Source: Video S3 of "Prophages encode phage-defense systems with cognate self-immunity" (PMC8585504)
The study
The authors examine BstA, a protein encoded by the prophage BTP1 carried in the genome of Salmonella Typhimurium strain D23580, and ask what it does when other phages infect the bacterium.

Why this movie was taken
To follow BstA inside individual living cells before and after phages are added. Cells express BstA from its native locus, fused to superfolder GFP (green; strain D23580 bstA-sfgfp), overlaid on phase contrast (grey). Phages are stained with SYTOX Orange, a nucleic acid dye, and appear red. Left panel: phage P22 HT, flowed continuously; right panel: phage 9NA, flowed for a limited time, then medium only. Cells are held in a microfluidic chamber at 37°C under flowing M9 medium with glucose and casamino acids. One frame every 1.5 min; the printed clock (h:min) runs from -00:24 to 02:36, with zero set in both panels to when phages are first seen. No scale bar is given. The large fixed object in each panel is not identified in the paper.

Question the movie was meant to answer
Where is BstA in the cell before and after phage exposure, does its distribution change over time, and what happens to the cells?

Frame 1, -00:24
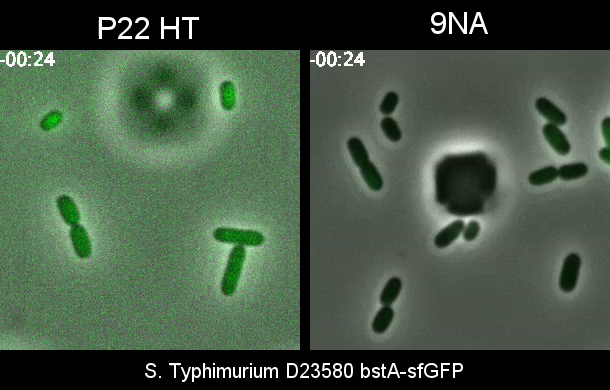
These Salmonella are lysogens: each carries the BTP1 prophage in its chromosome, dormant in most cells, and makes the prophage-encoded protein BstA from its native locus. Because BstA is fused to sfGFP, its signal reports where the protein sits in each living cell. The experiment will challenge these cells with two phages, P22 HT and 9NA. From other work, both are tailed double-stranded DNA phages that bind the cell surface, inject their genomes and, in a productive lytic infection, replicate them, assemble new virions and lyse the host. SYTOX Orange marks the phages by their DNA, so BstA can be followed before and after they arrive.

At 24 minutes before phages are first seen, the cells are uninfected and apparently healthy. They are intact rods, many joined as pairs or deeply constricted at midcell, as expected of a population dividing in rich medium, and no phage signal is visible around them. BstA is already present before any challenge and spreads through the cytoplasm without distinct foci, so its production does not require infection. Two short cells in the P22 HT chamber look brighter, perhaps because they hold more BstA or lie at a different angle. The overall brightness difference between the chambers probably reflects display scaling.

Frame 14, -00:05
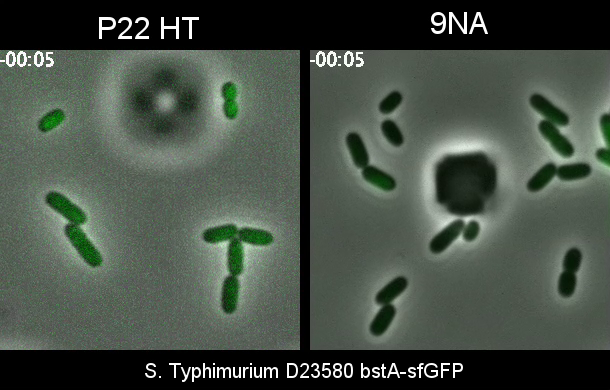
The uninfected cells are growing and dividing, so the BstA they already carry is compatible with ordinary proliferation. In the P22 HT chamber, the two touching rods each constrict at midcell and become a cluster of four. The neighbouring pair lengthens by roughly 40% in 19 minutes and pivots at its shared pole. In the 9NA chamber the lone rod pinches at its middle, and a joined pair bends apart. Growth is uneven, though: the tiny cell beside the fixed object barely enlarges. Underneath, the division machinery is presumably building new poles at midcell as replicated chromosomes separate.

BstA stays spread through the cytoplasm as cells elongate and constrict, with no lasting foci, and both halves of dividing cells carry it. One of the brighter short cells constricts while staying bright, so its stronger signal does not prevent division. No phage signal is visible yet, making this the baseline for later changes; the falling background in the P22 HT chamber is not a cellular response.

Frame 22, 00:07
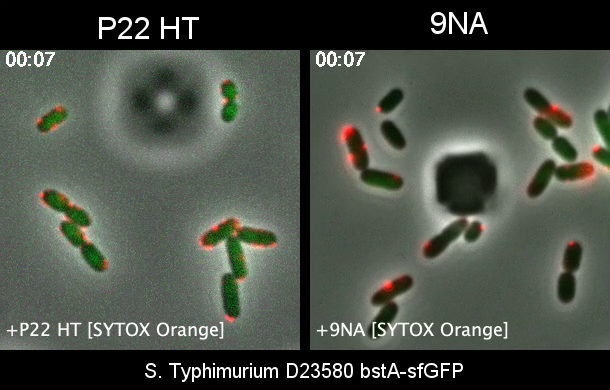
Phages have now reached the cells and are adsorbing to their surfaces, the first step of infection. In the P22 HT chamber, SYTOX Orange-stained particles appear at clock 00:00 and accumulate as small puncta along the sides and poles of nearly every cell. In other work, both phages use tailspikes to bind the O-antigen of lipopolysaccharide, which coats the whole cell. Loading by 9NA is patchier: some cells carry a single punctum, others large bright patches, probably phage clumps. Two of these patches disappear from cell poles within minutes, perhaps by detaching. Hazy signal over several 9NA-exposed cells could be stained DNA or dye entering, or out-of-focus phage, so injection is not yet shown.

BstA remains spread through the cytoplasm without clear foci, so phage binding alone has not visibly relocated it. The cells stay intact, and pairs in both chambers deepen their midcell constrictions, so division continues into early exposure.

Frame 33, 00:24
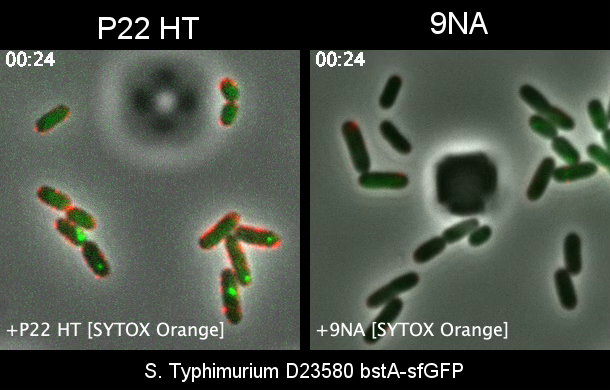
BstA is now changing its distribution inside P22 HT-exposed cells, gathering from the cytoplasm into bright intracellular foci. The first focus appears at about 00:15 in one cell of the left-hand chain, followed by others cell by cell, and by 00:24 five cells have them. The remaining cells are still diffuse, although phages coat them too. In some cells with foci, the rest of the cytoplasm dims, suggesting that existing BstA is recruited.

The lag after adsorption, the asynchrony and the foci's location inside the cell point to a step after DNA entry. BstA probably collects where injected phage DNA is replicating; phage DNA is not labelled inside these cells, but in a companion movie of the same study, BstA foci coincide with tagged P22 DNA.

In the 9NA chamber, most surface signal has faded, through washout, detachment or genome injection. BstA is still diffuse in nearly all cells, which keep elongating, but two touching cells show the first faint BstA concentrations by about 00:22, so a similar response may be starting there. No cell has lysed.

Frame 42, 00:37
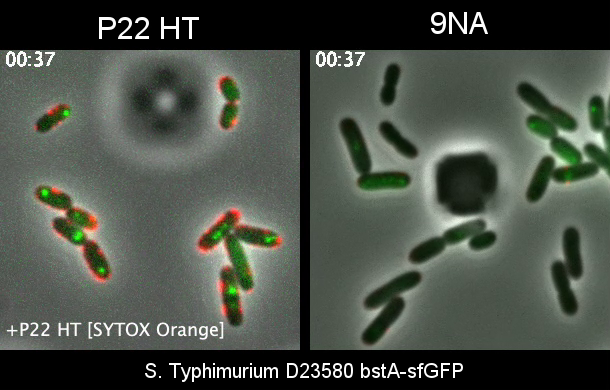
BstA is still being recruited into foci, and the response is spreading through the P22 HT-exposed cells. Four more cells acquire one, including the lone rod and the top cell of the chain. Most earlier foci persist in the same part of the cell, as expected for a lasting structure such as a phage replication site. One cell in the cluster, however, loses its distinct polar focus and looks diffuse again, so assembly may be reversible. The pair beside the fixed object remains diffuse despite bound phage. Most P22 HT cells now grow at less than half their pre-exposure rate, perhaps because infection is diverting or inhibiting host growth; the still-diffuse pair slows less.

BstA also forms foci in a minority of 9NA-exposed cells, so the response is not P22-specific. Clear polar foci appear in the two touching cells by 00:27, then in the rod below them, beside a bound phage, by 00:31, in an upright cell near the edge of view, and weakly in the joined pair at left. In the two touching cells, BstA also begins to brighten throughout the cytoplasm, so their protein level is probably rising. Other 9NA-exposed cells remain diffuse, elongate and constrict as phage delivery ends, so they may have escaped productive infection. No cell has lysed.

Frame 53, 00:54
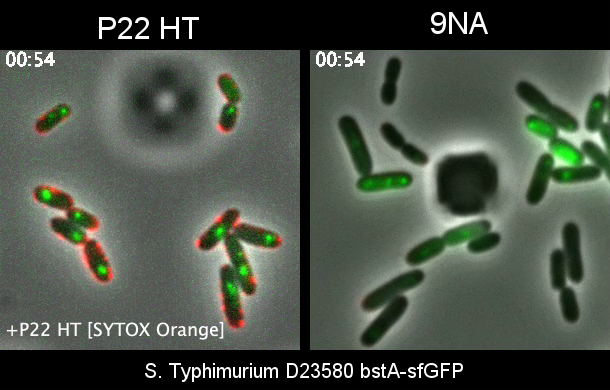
BstA recruitment is now nearly universal among P22 HT-exposed cells. The cell in the cluster that had turned diffuse forms a bright focus again by about 00:48, and the lower cell beside the fixed object gains its first, leaving its sister diffuse. Established foci persist without lysis. The chain and cluster, where foci came early, have slowed to about a quarter of their pre-exposure growth rate, whereas the pair that responded last still elongates steadily. Slower growth therefore goes with BstA recruitment, as expected if both follow active infection, but whether BstA blocks phage replication cannot be seen here.

The 9NA-exposed population is diverging. Foci persist in a minority, including one beside a phage still bound to its cell. The two touching cells that had formed polar foci brighten steadily until BstA fills them, and the cell below the fixed object brightens more weakly, so these cells are probably making more BstA during infection. The dim joined pair beside the fixed object shows a faint BstA concentration toward its pole nearest the object by about 00:52, as does the lowest rod near one pole, so quiet-looking cells may also be infected. The dim trio elongates at its pre-exposure rate, consistent with escape so far.

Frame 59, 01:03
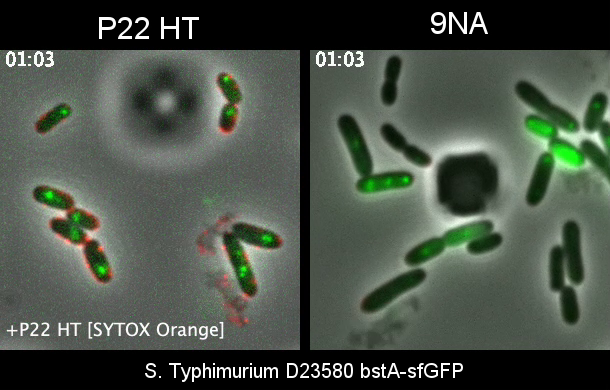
Infected cells have begun to lyse, so gathering BstA into foci does not keep the host alive. In the P22 HT cluster, two cells with established foci burst together between 00:58 and 01:00. Their rods collapse into ragged remnants and their concentrated BstA disperses, leaving a faint haze. Such abrupt failure suggests phage holin and endolysin breaching the membrane and wall. The SYTOX Orange signal left behind is probably adsorbed phage on envelope fragments, perhaps with released DNA, so it does not show whether new virions were made. The other P22 HT cells remain intact with foci, and the previously diffuse cell beside the fixed object now forms its own. Surface SYTOX Orange is already fading on intact cells, the lone rod keeping about a quarter of its 00:46 level, so this loss does not depend on lysis.

Among 9NA-exposed cells, one with foci lyses by 00:58, next to the bright pair, which keeps brightening. The lowest rod, dim overall but with a faint BstA concentration near one pole since about 00:39, lyses by 01:03. Even weak local BstA can thus mark a cell that will die, probably because it reports an infection under way.

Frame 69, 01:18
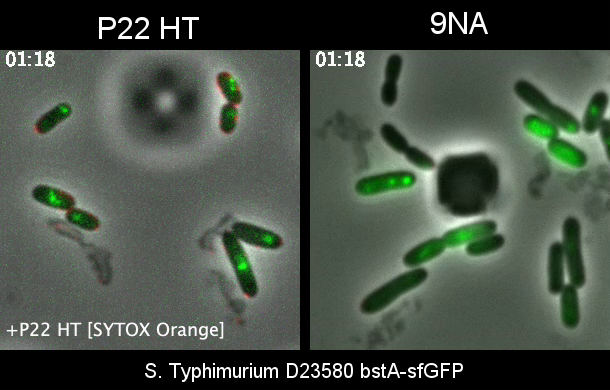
Lysis is spreading cell by cell through both populations. In the P22 HT chamber, the lower two cells of the left-hand chain, both with BstA foci, collapse between 01:07 and 01:10. Their BstA escapes as a brief haze and leaves thin envelope remnants, so it was probably held at the foci by contents of the intact cell. SYTOX Orange fades on remnants and on intact cells alike, probably through bleaching, detachment or a falling supply of stained phage. Seven P22 HT cells remain intact with foci.

Three more 9NA-exposed cells lyse: one below the bright pair by 01:06, a cell right of the bright pair by 01:16 and the upper rod of the left-hand joined pair by 01:18. That upper rod had only weak BstA foci, while its partner with bright foci survives, so focus brightness does not predict lysis timing. BstA in the brighter cell of the bright pair stops rising and dims slightly without lysis. Two of the dim trio no longer look like escapees: its longest cell holds local BstA concentrations by 01:06, its lowest cell brightens, and the trio's growth slows to about half its earlier rate. The signs appear within minutes of the first visible lysis, probably too soon for infection by progeny, so delayed first-round infection is likelier.

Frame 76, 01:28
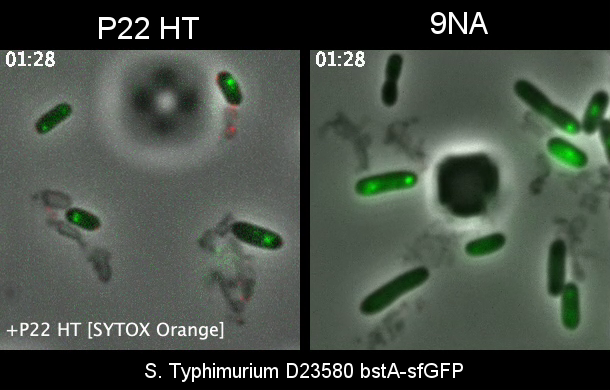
Lysis is accelerating in both populations. In the P22 HT chamber, three cells with BstA foci collapse: the upper cell of the left-hand pair by 01:22, the lower cell beside the fixed object by 01:25 and one rod of the cluster by 01:28. BstA disperses as a haze around the last. Four remain; in the lone rod the polar focus weakens while BstA gathers at the opposite pole, so recruited BstA can redistribute without lysis.

Among 9NA-exposed cells, one member of the bright pair and the longest of the dim trio lyse by 01:19, the joined cells below the fixed object by 01:21 and the dim joined pair beside it by 01:25. That pair had stopped elongating by about 00:54 and has carried BstA near one pole since about then, which strengthens until 01:24, so its infection probably began well before lysis and before any cell in view had burst. Infection by progeny from those cells is therefore unlikely here. Spontaneous BTP1 induction is also an unlikely general cause, as it affects about 0.2% of lysogens in culture (PMC5322425). In the lowest cell of the trio, brightening BstA resolves into two concentrations by 01:24. The long rod's polar BstA focus strengthens while the cell stays intact.

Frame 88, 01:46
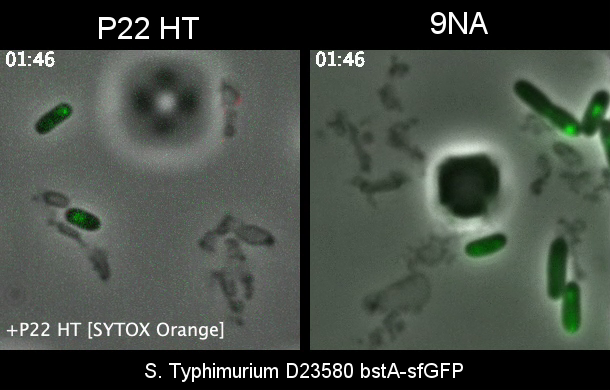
Lysis continues to remove infected cells, leaving only two intact cells in the P22 HT chamber. The last cell of the cluster bursts by 01:31, its BstA briefly lingering as a haze, and the upper cell beside the fixed object collapses by 01:42 with its focus still bright at 01:40. BstA therefore stays concentrated almost until the envelope fails. The lone rod's original polar focus is distinct again by 01:33, so that dimming was not permanent disassembly. Its last visible SYTOX Orange is gone by about the same time.

Among 9NA-exposed cells, the dim constricted cell lyses by 01:30 and the rod with bright foci by 01:31. The surviving bright cell follows by 01:36 and the long dim rod by 01:37. The dim rod leaves a pale ghost wider than the original cell, probably because endolysin weakened its wall. Cells with weak, focal or abundant BstA all die, so none of these patterns alone predicts survival. The lower touching pair grows by about a fifth, and its lower cell keeps BstA concentrated in two places, brightest toward the far pole by 01:46, possibly a late infection. The cell below the fixed object turns uneven too, with a local concentration at 01:43. The rod with the strong polar focus remains intact.

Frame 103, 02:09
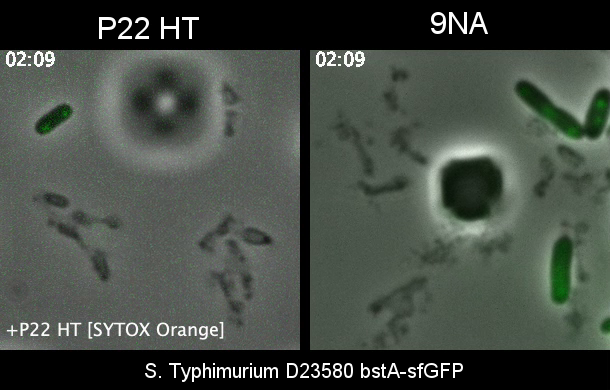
Lysis continues to remove cells slowly, leaving the lone rod as the only intact P22 HT-exposed cell in view. The last cell of the left-hand chain keeps its BstA foci at 02:01 but has collapsed by 02:04. A faint trace of BstA among its remnants is almost gone by 02:09, again suggesting that the protein disperses once the envelope fails. The lone rod stays intact without obvious growth, its BstA still in several foci, so a long-lasting infection response can precede any visible fate.

Among 9NA-exposed cells, the lower member of the touching pair bursts by 01:49, and the cell below the fixed object, whose BstA stays uneven, lyses by 02:03. The touching pair's upper cell instead brightens diffusely while lengthening and widening slightly, probably making more BstA during a late infection. The long rod's polar focus weakens from about 01:52 without lysis, and from about 02:03 the focus in its upright neighbour, present since about 00:33, fades as well. BstA may be redistributing in both, although a focus shift could contribute. If real, these changes would show recruitment reversing in cells that survive for now.

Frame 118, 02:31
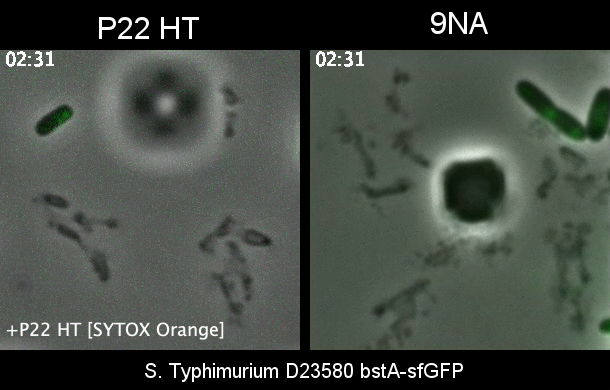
A late lytic event kills the brightly labelled 9NA-exposed cell. It keeps abundant, diffuse BstA until 02:22, then bursts by 02:24, leaving a ragged envelope. Its BstA spreads as a broad haze that is much weaker by 02:31, as expected for soluble cytoplasmic protein diffusing and being carried off by the flow. The abrupt collapse after a long intact phase fits holin-triggered lysis. High BstA did not save this cell. Its diffuse brightening resembles that of the earlier bright pair, which began with BstA foci, so late 9NA infection is the likelier cause. BTP1 induction is not excluded, but it is rare in culture (PMC5322425), and bstA is transcribed with the prophage's own cI repressor gene (PMC7067206), so rising BstA is not a sign of induction.

The survivors are nearly static. The long 9NA-exposed rod stays intact with little growth, holding BstA at one pole and in a patch nearer midcell. Its upright neighbour also stays intact, but by about 02:15 its BstA has become diffuse. The lone P22 HT-exposed rod persists with several shifting foci and no obvious growth. These cells may be stalled in infection, but survival is not yet recovery.

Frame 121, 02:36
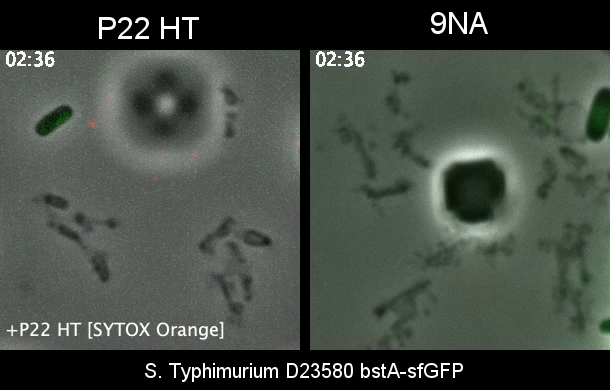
The long 9NA-exposed rod finally lyses, so at least this apparently stalled cell was still heading toward death. It keeps BstA at one pole and near its midcell constriction at 02:34, but by 02:36 its whole length has collapsed into scattered envelope fragments. Both sides of the constriction fail within one frame interval, probably because they still shared a cytoplasm. BstA remains only as a faint haze, again dispersing once the envelope breaks. Late holin-triggered lysis after 9NA infection is the likeliest cause.

Its neighbour stays intact with mostly diffuse BstA, as does the lone P22 HT-exposed rod, whose BstA now looks granular. A few SYTOX Orange puncta appear near that rod without clearly binding it, probably phages from the continuing inflow.

Overall, BstA relocates after phage exposure, yet most cells die. This would fit abortive infection, in which infected cells die without releasing many phages, but progeny output is not shown here. In companion movies of the same study using a virulent P22, infected cells lyse with or without BstA, while infection spreads to neighbours only where BstA is absent. Lysis therefore need not be caused by BstA.

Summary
These Salmonella make BstA from their BTP1 prophage and keep it diffuse in the cytoplasm while growing and dividing before challenge (-00:24 to 00:00). P22 HT coats nearly every cell from 00:00; 9NA loading is patchier. In P22 HT-exposed cells, BstA gathers into foci cell by cell from about 00:15, and all 11 cells have had foci by about 01:03. The first 9NA-exposed cells show faint concentrations by about 00:22 and clear foci by 00:27, others much later; two that start with foci then fill with bright, diffuse BstA. The lag after adsorption suggests that BstA is recruited by an event following DNA entry, probably phage DNA replication. Growth slows in P22 HT-exposed cells, most where foci came early. Lysis begins at about 00:58 in both chambers and continues asynchronously, probably through phage holin and endolysin. BstA disperses as each envelope fails. By 02:04, 10 of 11 P22 HT-exposed cells have lysed. The last 9NA-exposed lysis comes at 02:36, leaving only cells near the chamber's right-hand edge of view intact.

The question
The movie answers location and fate clearly, but mechanism only partly. BstA is diffuse before exposure (-00:24) and stays so during early adsorption (00:07). It then concentrates in foci, first in P22 HT-exposed cells (00:15 to 00:24) and then in some 9NA-exposed cells (clearly from 00:27). The foci can shift, fade and reappear, and most persist until lysis. Most cells die (01:03, 01:46, 02:36), including 9NA-exposed cells with only faint local BstA. The movie itself cannot show that foci contain phage DNA, that BstA blocks replication, or that death is abortive. Companion movies of the same study help for P22: BstA foci coincide with tagged phage DNA, infected cells lyse with or without BstA, and infection spreads through neighbours only without it. The same tests are still needed for 9NA.

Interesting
1. Two touching 9NA-exposed cells form BstA foci by 00:27, then brighten throughout from about 00:31, more than fourfold by 01:07, before lysing; another brightens diffusely by 02:09. The brightening is clear, its cause uncertain. Infection probably raises BstA synthesis: spontaneous BTP1 induction affects only about 0.2% of lysogens in culture (PMC5322425), and bstA is transcribed with the repressor gene cI (PMC7067206). A cI-bstA promoter reporter beside a BTP1 lytic-promoter reporter would test this.

2. Bound SYTOX Orange fades on P22 HT-exposed cells from about 00:50, on intact cells and remnants alike, and the lone rod is bare by 01:33, staying so at 02:36 although puncta pass nearby. The shared timing favours bleaching, detachment or falling phage supply. Infection may also have altered the O-antigen, since P22's own gtr genes can block its tailspike (PMC4413052), but confidence is low. Adding freshly stained phage late, and measuring O-antigen, would separate these.

3. Some dim 9NA-exposed cells that seemed to escape develop faint local BstA well before lysis: the dim joined pair from about 00:52, when its growth stops, and one of the trio by 01:06, but they lyse only at about 01:19 to 01:25. These signs precede or closely follow the first visible lysis at 00:58, so slow first-round infection is likelier than infection by released progeny; cells turning focal later could be either. Confidence is moderate. Collecting outflow for plaque assays, and comparing wild-type with ΔbstA cells, would test it.

